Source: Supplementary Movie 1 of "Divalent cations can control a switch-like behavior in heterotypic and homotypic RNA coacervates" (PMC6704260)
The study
The authors work in vitro, without cells, with a short arginine-rich peptide, RP3 ({RRASL}3), and a long single-stranded RNA, polyU (800-1000 kDa). They test how divalent cations affect liquid-liquid phase separation of peptide with RNA and of RNA alone.

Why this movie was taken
To watch one sample by two-colour confocal fluorescence while its magnesium concentration is changed. It contains 500 µM RP3 and polyU at 2x by weight, with droplets preformed at 10 mM Mg2+. Concentrated MgCl2 is injected during imaging, in two steps, to 150 mM and then 500 mM final. RP3 is traced with 0.5 µM RP3-AF594 (orange/red) and RNA with 0.5 µM of a short FAM-labelled RNA oligo, UGAAGGAC (green); yellow means both signals overlap. Single merged panel, room temperature. Scale bar 20 µm. Playback is stated as 50 frames per second; the real frame interval is not given and no clock is printed.

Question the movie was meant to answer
What happens to the droplets, and to the peptide and RNA signals in them, as magnesium is raised?

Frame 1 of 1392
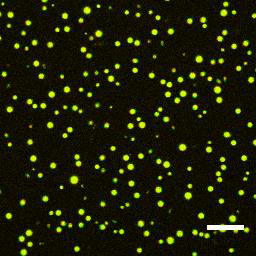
This cell-free system condenses through opposite charges. RP3 is a short peptide with six arginines, and polyU is a long, flexible RNA with a phosphate on every nucleotide and little tendency to base-pair. Arginines bridge many phosphates through weak, reversible contacts, and released counterions help drive separation into a dense peptide–RNA liquid and a dilute surrounding solution. Similar arginine–RNA contacts help build ribonucleoprotein condensates in cells.

At 10 mM Mg2+ the droplets are intact: RP3-AF594 and the FAM oligo concentrate together in more than 200 round bodies, mostly about 2–3.5 µm across with the largest a little over 4 µm, over a dark background. Their roundness fits a liquid shaped by surface tension, though fusion or recovery after bleaching would test that better. Both signals fill the larger droplets with no evident core or shell, so peptide and RNA appear mixed; small offsets at some edges probably reflect droplet motion between channel scans. The oligo is only a tracer and may not partition exactly like polyU.

The injections will test this balance. Mg2+ and its chloride should screen charge, and Mg2+ can compete with arginine for phosphates, which may dissolve the droplets. But Mg2+ can also bridge phosphates, so enough of it might condense RNA without peptide.

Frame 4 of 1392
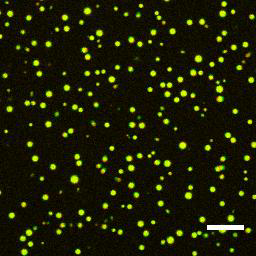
The condensates are at rest in composition: both RP3-AF594 and the FAM oligo stay concentrated in the same droplets, at similar brightness and size, and the surrounding solution stays dark. Nothing suggests that extra Mg2+ has reached this field yet, so these frames serve as the 10 mM baseline.

Two droplets appear caught while joining. At right, below mid-height, neighbours of about 2.7 and 2.6 µm are replaced by one elongated body holding both tracers, as expected of two liquid drops that have just met. Overlap at different depths could look the same, so the next frames must show whether it rounds.

Elsewhere droplets shift by up to a micrometre or so in different directions, and small ones fade in and out as they probably cross the focal plane. That fits Brownian motion of freely suspended droplets, with no shared drift of the kind an injection would push through the sample. If the solution is about as viscous as water, this much motion would put successive frames very roughly half a second apart.

The peptide–RNA offsets now appear on different droplets and point in different directions, while some earlier ones have gone. This supports motion between channel scans over any real demixing of peptide from RNA.

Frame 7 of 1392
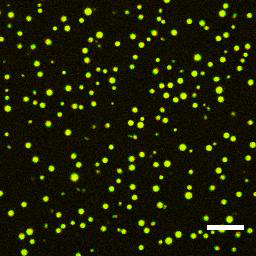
The condensates still hold their 10 mM Mg2+ composition: RP3-AF594 and the FAM oligo stay together in the droplets at similar brightness, the solution between them stays dark, and no common drift suggests an injection. One droplet that showed a strong peptide–RNA offset now has overlapping signals, again favouring motion between channel scans over demixing.

The droplets fuse and round up like a liquid. The elongated body at right, seen in frame 4, is now one round droplet of about 3.2 µm, close to the combined volume of its two parents. Left of centre, two more touching droplets, about 2.8 and 2.5 µm across, are replaced by one round droplet of about 3.2 µm between their earlier positions. This gives the first direct support for liquidity: surface tension rounds a merged drop as arginine–phosphate contacts break and re-form. In the second case one partner could instead have left the focal plane, since the merging itself is not caught. Most other close pairs remain separate, so contact does not guarantee fusion, or they lie at different depths.

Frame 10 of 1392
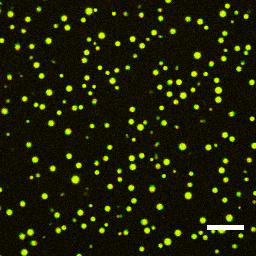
The condensates remain at their 10 mM Mg2+ baseline. RP3-AF594 and the FAM oligo are still concentrated in the same droplets, the surrounding solution is still dark, and neighbouring droplets move in unrelated directions, so there is no sign yet of an injected Mg2+ front or flow.

Thermal motion continues to rearrange the suspension. Many larger droplets stay close to their earlier positions, while small ones are harder to follow and several dim, brighten or disappear, as expected if they diffuse faster and leave the thin confocal section. Fresh peptide–RNA offsets appear on a few droplets, in differing directions, again without a lasting core or shell.

I see no convincing new fusion. Several close pairs keep their separate, round outlines, so they have probably not made contact, or lie at different depths. Net charge on the droplet surfaces could also slow merging, but the movie does not test that.

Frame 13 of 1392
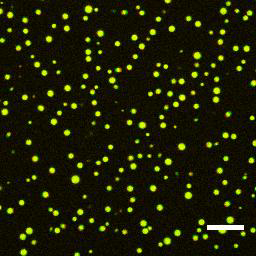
The condensates are still in their 10 mM Mg2+ state, but they have probably coarsened a little by fusion. Left of centre, two close pairs of droplets, about 2.8–2.9 and 2.3–2.4 µm across, have each given way to one round droplet of about 3.1 µm, near the size expected if their volumes combined. That strengthens the case for a liquid: arginine–phosphate contacts rearrange quickly enough for surface tension to restore a sphere between the frames compared. The first pair is the more convincing. Beside the second a faint body remains where the smaller partner was, so that partner may simply have drifted out of focus. Other close pairs and a triplet toward the bottom stay separate, so proximity alone does not ensure merging.

RP3-AF594 and the FAM oligo still share the droplets, and the solution stays dark. Two droplets now show strong peptide–RNA offsets in opposite directions, as independent motion between channel scans would give. Unrelated droplet movements give no sign of Mg2+ injection.

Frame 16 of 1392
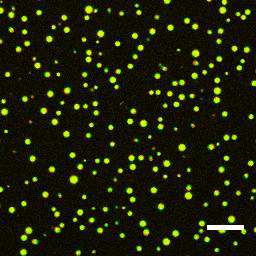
The condensates are still at their 10 mM Mg2+ baseline: RP3-AF594 and the FAM oligo share the same droplets, the solution stays dark, and neighbours keep moving in unrelated directions, with no sign of injected salt or flow.

The two droplets that had strong, opposite peptide–RNA offsets have no clear successors with that pattern: the droplets now nearest those places show largely overlapping signals. Lasting demixing would have kept peptide and RNA apart, so this again favours motion between channel scans.

Coarsening may have continued slightly. In the triplet near the bottom, the smallest droplet is gone and the one it sat against is perhaps a little larger, as fusion would give, but the gain is near the measurement limit and the small one could have left focus. Many close pairs persist side by side without merging, so they may not be in contact, or something such as surface charge may slow their fusion.

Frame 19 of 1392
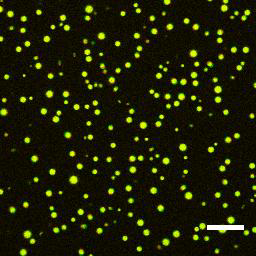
The condensates remain in their 10 mM Mg2+ state: RP3-AF594 and the FAM oligo still concentrate in the same droplets, the solution between them stays dark, and neighbours move in unrelated directions, with no sign of injected salt or flow.

One more fusion is likely. Near the lower left, two adjacent droplets, about 3.6 and 3.2 µm across, are replaced by a single round droplet of about 3.9 µm lying between their earlier positions, roughly the size expected if their volumes joined. The merging itself is not caught, so one partner could instead have left focus, but the position and growth favour coalescence of a fluid peptide–RNA phase.

Several other close pairs have shifted or turned relative to each other without merging, which suggests they are not stuck together. A droplet at right that had a clear peptide–RNA offset now shows overlapping signals, again as expected from motion between channel scans.

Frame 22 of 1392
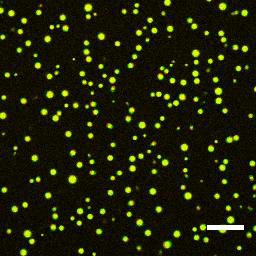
The condensates are still at their 10 mM Mg2+ baseline: RP3-AF594 and the FAM oligo stay concentrated in the same droplets, the solution between them stays dark, and neighbours move in unrelated directions, so injected salt has not visibly reached this field.

Slow coarsening probably continues. Near the upper right corner, two close droplets, about 2.9 and 2.5 µm across, are replaced by one round droplet of about 3.4 µm, roughly the size expected if their volumes joined. The merging itself is not caught, so one partner may instead have left focus. The larger droplet that probably formed by fusion near the lower left remains round and similar in size.

Toward the right, two droplets have moved together until their edges seem to meet, yet they keep separate outlines. They may overlap at different depths, or a thin film of solution may still have to drain before they can fuse. Peptide–RNA offsets again appear on different droplets, as expected from motion between channel scans.

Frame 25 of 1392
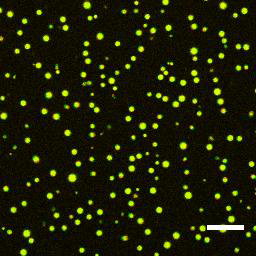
The condensates are still in their 10 mM Mg2+ state, and coarsening goes on. In three places, one right of centre and two left of centre, a close pair is replaced by one round droplet lying between the earlier positions. Right of centre, droplets of about 3.0 and 2.3 µm give one of 3.3 µm; higher on the left, two of about 2.4 µm give one of 3.1 µm, both near the size expected if their volumes joined. The third product does not measurably grow, so there the small partner may have left focus. No droplet in these baseline frames is seen to do the reverse, so the trend toward fewer, larger bodies is probably real fusion of a fluid phase, although these mergers are not caught midway.

The pair at right whose edges seemed to meet has instead drifted apart. They either passed at different depths or touched too briefly for the solution between them to drain, so they were not stuck together.

RP3-AF594 and the FAM oligo still share the droplets, the strongest earlier offset near the bottom has gone, and neither dissolution nor flow marks an arrival of Mg2+.

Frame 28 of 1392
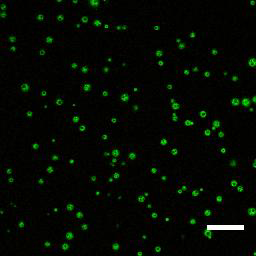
The condensates have lost nearly all their RP3-AF594 signal and begun to hollow out, while part of the FAM oligo remains in them. This abrupt break from the baseline is probably the first injection, aimed at 150 mM Mg2+: the whole arrangement of droplets has changed, as flow or refocusing would cause, so individual droplets cannot be followed across it. Droplets in view fall from about 230 to 125 and their FAM signal drops by roughly 40%, but RP3 relative to FAM falls about six-fold.

The dark haze between the droplets, which reports dissolved tracer, also falls, to about a fifth or less of its baseline in both channels. Released peptide is therefore not accumulating here. More likely unlabelled MgCl2 stock has displaced the labelled solution, so Mg2+ in this field may for now be well above the mixed value.

Mg2+ probably occupies RNA phosphates while the added salt screens charge, so arginines let go and the small peptide escapes and is swept away. Long polyU should leave more slowly, and abundant Mg2+ could even hold it together, but the oligo reports on it only indirectly.

Smaller droplets often have one dark centre within an RNA-rich rim, while larger ones hold several dark pockets. These are probably vacuoles of dilute solution, formed when the sudden salt change makes the droplet interior unstable faster than material can diffuse out. The droplets are therefore out of equilibrium, not settled shells.

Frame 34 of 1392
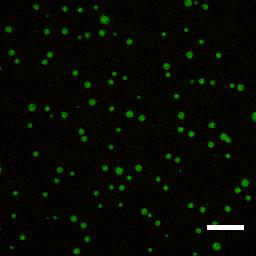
The RNA-rich droplets are relaxing after the salt jump. In frame 28 they had sharp dark holes ringed by FAM-oligo; now most are nearly filled, with only faint mottling in the larger ones. This supports the holes being transient vacuoles rather than stable shells: dilute solution has probably been expelled or exchanged as ions and RNA re-equilibrated across each droplet. A focal shift could hide some holes, but not readily in so many at once.

The droplets also dim by about a fifth in the FAM channel, mostly by frame 31, without clear shrinkage. With RP3-AF594 still almost undetectable in them, the short oligo may be leaving, or the RNA network loosening as Mg2+ displaces arginine; bleaching or focus may contribute.

Meanwhile the haze of dissolved tracer roughly doubles in both channels from its low at frame 28. The droplets have hardly shrunk, so this is probably the displaced sample mixing back in, which would also bring a local excess of Mg2+ down.

Neighbouring droplets travel together by about 4 µm and then about 3 µm over successive thirds of a dozen frames, slowing as residual injection flow would. Right of centre, two droplets have come into contact but have not visibly fused.

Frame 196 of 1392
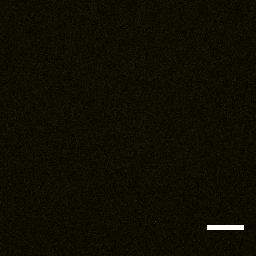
The RNA-rich bodies dissolve, leaving a single mixed solution. Their number slips from about 110 to 80 by frame 49 while those left keep their FAM brightness. They then shrink and fade: about 30 remain at frame 61, 15 at frame 64 and essentially none after frame 70. Large bodies shrink almost in place, one from about 4.6 µm at frame 55 to 3.2 µm at 67 before vanishing, so this is dissolution and not loss of focus. Isolated faint specks linger until about frame 97, and nothing re-forms through frame 196.

The haze of dissolved RP3-AF594 and oligo climbs through the same frames, but its rise began at frame 28, well before most bodies dissolved, and it levels off slightly below its 10 mM value. It therefore mainly reports the displaced sample mixing back in, more than contents released by the droplets.

That timing offers an explanation for the RNA-rich bodies. They lasted while the field was probably rich in MgCl2 stock and vanished as mixing brought Mg2+ down toward 150 mM, so a passing excess of Mg2+ may have held the RNA together after the peptide left. Slow dispersal of long, entangled polyU would also fit.

The lasting absence of droplets suggests that 150 mM Mg2+ blocks peptide–RNA condensation but is too little to condense polyU alone. In other work long polyU without a crowding agent needs about 250 mM (PMC9706566). The 500 mM step will test whether Mg2+ can do that here.

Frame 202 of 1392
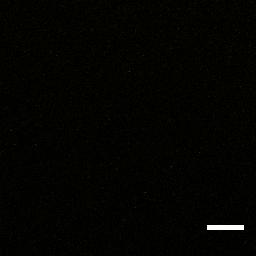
The mixed solution has probably just met the second injection, towards 500 mM Mg2+, though no condensed phase has appeared yet. The weak, even haze from dispersed RP3-AF594 and FAM oligo collapses across the whole field within about five frames: the peptide signal falls first, and by frames 201–202 both tracers are down to about a quarter of their level.

This is too steep for simple dilution of a well-mixed sample, unless the injected volume was large. More likely, dense, unlabelled MgCl2 stock has sunk or flowed through the imaged plane and temporarily pushed labelled solution aside. The first injection gave the same sign, a sudden fall in both tracers' haze that then recovered over some tens of frames, which supports displacement. RNA condensing elsewhere could also draw the oligo out of solution, but that would not readily explain the loss of RP3 as well. A shift in focus or detection remains possible.

The few faint specks are at noise level and are not evidence of new droplets. Whether Mg2+ alone can condense polyU therefore remains open until the solution mixes.

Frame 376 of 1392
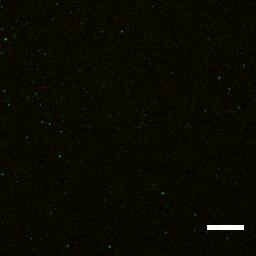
PolyU has probably begun to condense again, this time held together by Mg2+ rather than by RP3. Faint FAM-oligo specks appear from about frame 215, and two to three dozen dot the field by frame 231. At this concentration, Mg2+ probably neutralises and bridges enough RNA phosphates for chains to attract one another, while arginine is outcompeted and screened. Other work also finds that divalent cations alone can condense long polyU (PMC9706566). The FAM oligo presumably joins as a passenger, so it reports polyU indirectly.

The specks do not simply accumulate. They peak at about 75 near frame 271, then thin to roughly 35–45 by frames 319–376, while a few become clearly brighter, about 1–1.6 µm across. A faint, even haze has returned over the same time, supporting the idea that unlabelled MgCl2 stock briefly displaced the sample and is now mixing in. Some early specks may have formed in that local Mg2+ excess and redissolved, or they drifted out of the thin focal plane or fused. The brightest lean toward FAM over RP3-AF594, but most are too small and dim to judge for peptide.

The early specks wander, but most of the bright ones hold position from frame 318 on, so they have probably settled on the glass. Brightening could reflect fusion, continued RNA uptake or sinking into focus. Whether they are liquid droplets or solid aggregates is not yet resolvable.

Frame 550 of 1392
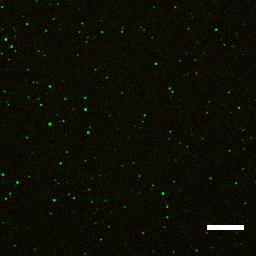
PolyU condensation is advancing under high Mg2+. FAM-oligo bodies rise from a few dozen mostly faint specks to about 150, some 100 of them clearly bright, spreading from mainly the left half to the whole field, and the brightest now reach about 2 µm. The larger ones show no clear RP3-AF594 enrichment, which fits Mg2+ bridging RNA phosphates while the peptide stays dispersed. The faint haze in both channels rises slightly too, probably as labelled solution keeps mixing back in.

Many bodies hold position while new ones appear, so droplets formed above are probably sinking onto the glass, though local nucleation and growth would look similar. Contact with the glass is not always lasting: one bright body near the upper right corner sits still from about frame 421 to 484, shifts slightly, and is gone by 490.

The bodies can coalesce, which is the best sign of liquidity. Left of centre, two specks about 3.5 µm apart sit apart until frame 439. By 442 one has moved against the other, they stay side by side through 448, and by 451 a single, much brighter body occupies the place of the one that had not moved. A landing droplet could mimic such brightening, but the approach and contact beforehand favour fusion.

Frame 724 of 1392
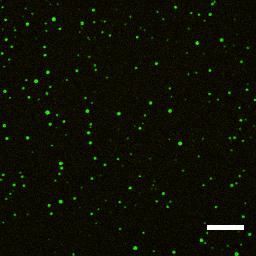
Mg2+-held polyU condensates keep growing and accumulating. FAM-oligo bodies now number about 200, and the largest have gone from about 2 to roughly 2.3–2.5 µm, with most of the gain after frame 637. RP3-AF594 still shows no clear enrichment in them.

Arrival of mobile bodies and coalescence onto settled ones together drive the growth. Left of centre, a small body of about 1.5 µm settles by frame 640; a mobile one approaches it at 643–646, and by 649 a single body of about 2.3 µm sits at the settled one's place and stays put. This is delivery of already condensed RNA followed by fusion, and not slow growth of one body on the glass. Other bodies, once settled, brighten in place.

Lower left, the same sequence is clearer. A newcomer drifts in from frame 661, comes to within about 3 µm of a settled body at 667, and by 670 one brighter body remains at the settled one's place. By frame 712 that body gains a close neighbour, then a second, and these stay distinct through 724. Coming to rest at the settled partner's position suggests that bodies on the glass are held there. Prompt rounding favours a liquid, but slow-merging gels are not excluded for the pairs that persist.

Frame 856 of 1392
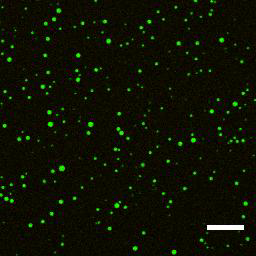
PolyU condensates under high Mg2+ are now growing by merging as well as by accumulation, and the largest FAM-oligo bodies reach about 3 µm. The clearest case is lower left. Two neighbours stay side by side from frame 724 to 769 and become one body by 772. A newcomer then drifts in, touches it by 838, swings around its side, and by 847 a single, bigger, round body remains. A second fusion lies left of centre: a bright body leaves its place after about 835, reaches a smaller one at 850–853, and by 856 only the smaller one's position is occupied, by a larger round body. This supports a liquid held by reversible Mg2+–phosphate bridges, although no neck is caught.

Merging is not immediate, since the first pair waited some 45 frames and another pair near the centre stays in apparent contact from 835 to 856. Slow film drainage or viscous RNA could explain that, as could different heights.

Some seemingly settled bodies also move by several micrometres and stop again, so holding position did not mean firm attachment to the glass. That mobility probably brings partners together while large droplets continue arriving from above. RP3-AF594 still shows no enrichment.

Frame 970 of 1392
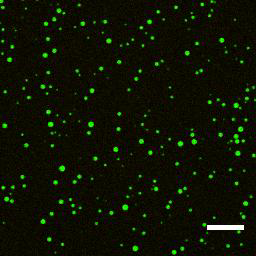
The polyU condensates are now coarsening through collisions between moving bodies and stationary ones. Some two dozen FAM-oligo bodies, several fairly large, travel more than 4 µm, nearly all toward the lower right, while about 200 hold still. Such a shared direction suggests a slow current, or rolling along a tilted glass surface, more than Brownian motion alone.

In the clearest case, below centre, a large body takes up a tiny neighbour by frame 859, then rests close against a second from 859 to 901. By 904 one round body of about 3 µm sits at the second partner's position. Another travels nearly 20 µm to a small body near the right edge, touches it around 907 and by 910 is one larger body. The smaller partners probably adhere to the glass and anchor the fused drops. A long wait in contact followed by rounding within about three frames fits a liquid whose surfaces are slow to break through but whose interior flows readily, though no neck is caught.

The touching pair near the centre instead separates by about 871, and one member fuses with another neighbour by 874, so that contact was not a slow merger. RP3-AF594 remains unenriched, consistent with RNA held by Mg2+ without peptide.

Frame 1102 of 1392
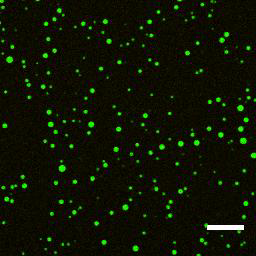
The polyU condensates keep coarsening as mobile bodies run into anchored ones, and the largest now reach about 3.5 µm. At lower left, a FAM-oligo body drifts nearly 20 µm to the largest droplet there, sits against it from about frame 1036 to 1057, and has merged by 1060. That delay suggests a film of solution must drain before Mg2+-bridged RNA chains can mix.

Near the right edge, two large neighbours and a small one become one round body between frames 1096 and 1099, close to their combined volume. It sits where the smallest partner was, and a fusion just above it also ends at the small partner's place. This supports small droplets being the glass-bound anchors, though at lower left the large partner stayed put. Rounding within three frames is as expected of a liquid, though again no neck is caught.

Drift still runs mostly rightward and downward, favouring a slow current or tilt. A new touching pair at upper right remains unmerged, and RP3-AF594 shows no enrichment, so RNA condensation still appears peptide-independent.

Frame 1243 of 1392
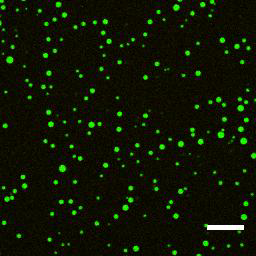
The polyU condensates keep coarsening by collision and fusion, with RP3-AF594 still unenriched in them. Right of centre, two small FAM-oligo bodies sit side by side from frame 1102 to 1219. One swells by 1186 as a newcomer vanishes beside it, then the pair becomes one round body by 1222, at the smaller partner's place. Contact lasting more than 100 frames followed by rounding within three again fits slow drainage of the solution between drops, then fast flow of RNA held by reversible Mg2+ bridges.

Other fusions end at the larger partner's place. At right, a droplet touches a larger neighbour by 1105 and has joined it by 1111; the neighbour stays put and reaches about 3.8 µm by the end of the interval. Above the scale bar, a small drifting body comes to rest against a larger one and is gone by 1222, with the larger unmoved. Anchoring therefore does not depend strictly on size.

The touching pair at upper right separates by about 1117, one member resettling about 8 µm away toward the lower right by 1126, so contact need not lead to fusion. The largest drops grow only modestly, from about 3.5 to 3.8 µm, while small newcomers keep appearing, probably still sinking or drifting in.

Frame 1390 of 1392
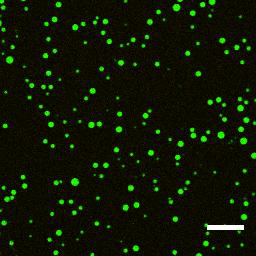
The Mg2+-held polyU condensates are still coarsening as the movie ends, and one fusion is caught midway. Below and right of centre, a FAM-oligo body leaves its place after frame 1317 and comes to rest beside a neighbour of equal size, both about 2.3 µm, by 1333–1339. At 1342 they are one oval body and by 1345 a round one of about 3 µm, close to their combined volume. Brief elongation and prompt relaxation are what surface tension does to a liquid.

Anchoring is reversible even for big drops. At lower left, the largest body begins to move after about frame 1270, travels about 10 µm to a smaller partner by 1300 and is fused with it, at the partner's place, by 1303, reaching about 4.2 µm. Nearby, a body that had just taken up a small neighbour stays until 1351, then moves off and stops unmerged beside another droplet.

RP3-AF594 stays unenriched. Overall, Mg2+ appears to switch the condensing partner: peptide–RNA droplets dissolve after the first step, and RNA droplets form after the second, presumably through bridged phosphates. Growth has not visibly reached equilibrium.

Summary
This cell-free system switches what holds its droplets together as Mg2+ rises. At 10 mM (frames 1–25), RP3-AF594 and the FAM oligo share round, mobile droplets, presumably held by reversible arginine–phosphate contacts; several probable fusions, one with an elongated intermediate at frame 4, suggest a liquid. By frame 28, probably just after the first injection, droplets have lost nearly all peptide signal and contain dark pockets, which mostly fill by frame 34. Both tracers' haze in the surrounding solution has also collapsed, probably because unlabelled MgCl2 stock displaced the sample. As the haze recovers, the remaining RNA-rich bodies dissolve, nearly all by frame 70, and the solution stays mixed through frame 196. Mg2+ and chloride have probably screened and outcompeted arginine.

Around frames 198–202 the haze collapses again, probably at the second injection. FAM-oligo specks appear from about frame 215, thin out, then accumulate, probably by sedimentation, without clear RP3 enrichment once large enough to judge. They collide and fuse, reaching about 4.2 µm by the end. Mg2+ probably bridges or neutralises polyU phosphates enough for RNA to condense alone. Coarsening is still under way when the movie ends.

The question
Raising Mg2+ first dissolves the peptide–RNA droplets, then produces RNA-rich droplets without visible peptide enrichment. The movie answers this clearly for the two tracers. Frames 1–25 show shared droplets, 28–34 peptide loss before RNA loss, 34–70 dissolution, 70–196 a mixed solution, and 215–1390 RNA-tracer droplets forming and growing.

It answers the mechanism only partly. The 8-nucleotide oligo stands in for polyU, and weak RP3 retention could be hidden in a merged, compressed panel, especially in small specks. Injection times are inferred, local Mg2+ is unknown and probably overshoots just after each injection, and two steps cannot locate thresholds; other work puts long polyU alone near 250 mM without a crowder (PMC9706566). The study's companion movie, of polyU with PEG and no peptide, shows RNA droplets lost after EDTA and re-formed after MgCl2, which supports peptide-independent condensation. A MgCl2-free injection and a peptide-free sample under the present conditions would still be needed to separate dilution, ionic strength and Mg2+ bridging.

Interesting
1. Dark pockets open inside droplets as peptide leaves (frame 28) and mostly fill by frame 34. They could be transient vacuoles, formed when droplet interiors become unstable faster than material diffuses out. I am fairly confident they are transient, less so about the cause. Fast z-stacks with an inert dye, comparing sudden with gradual Mg2+ addition, would test this.

2. Peptide signal leaves well before RNA-tracer signal (frames 28–70), and the RNA-rich bodies last only while the haze is still recovering. They could be RNA held by a passing local excess of Mg2+, an early version of the final state, or long, entangled polyU dispersing slowly. The order is clear, the reason a guess. Premixed injections without overshoot, a soluble dye in the MgCl2 stock and directly labelled polyU of several lengths would distinguish these.

3. RNA droplets can touch for tens to more than 100 frames, then round within about three frames or separate, and fused drops often stay at one partner's place (frames 724–1390). Slow film drainage and reversible glass adhesion are plausible, with moderate confidence. Passivated glass, timed imaging, photobleaching recovery and optical-trap fusion would test these and measure fluidity.

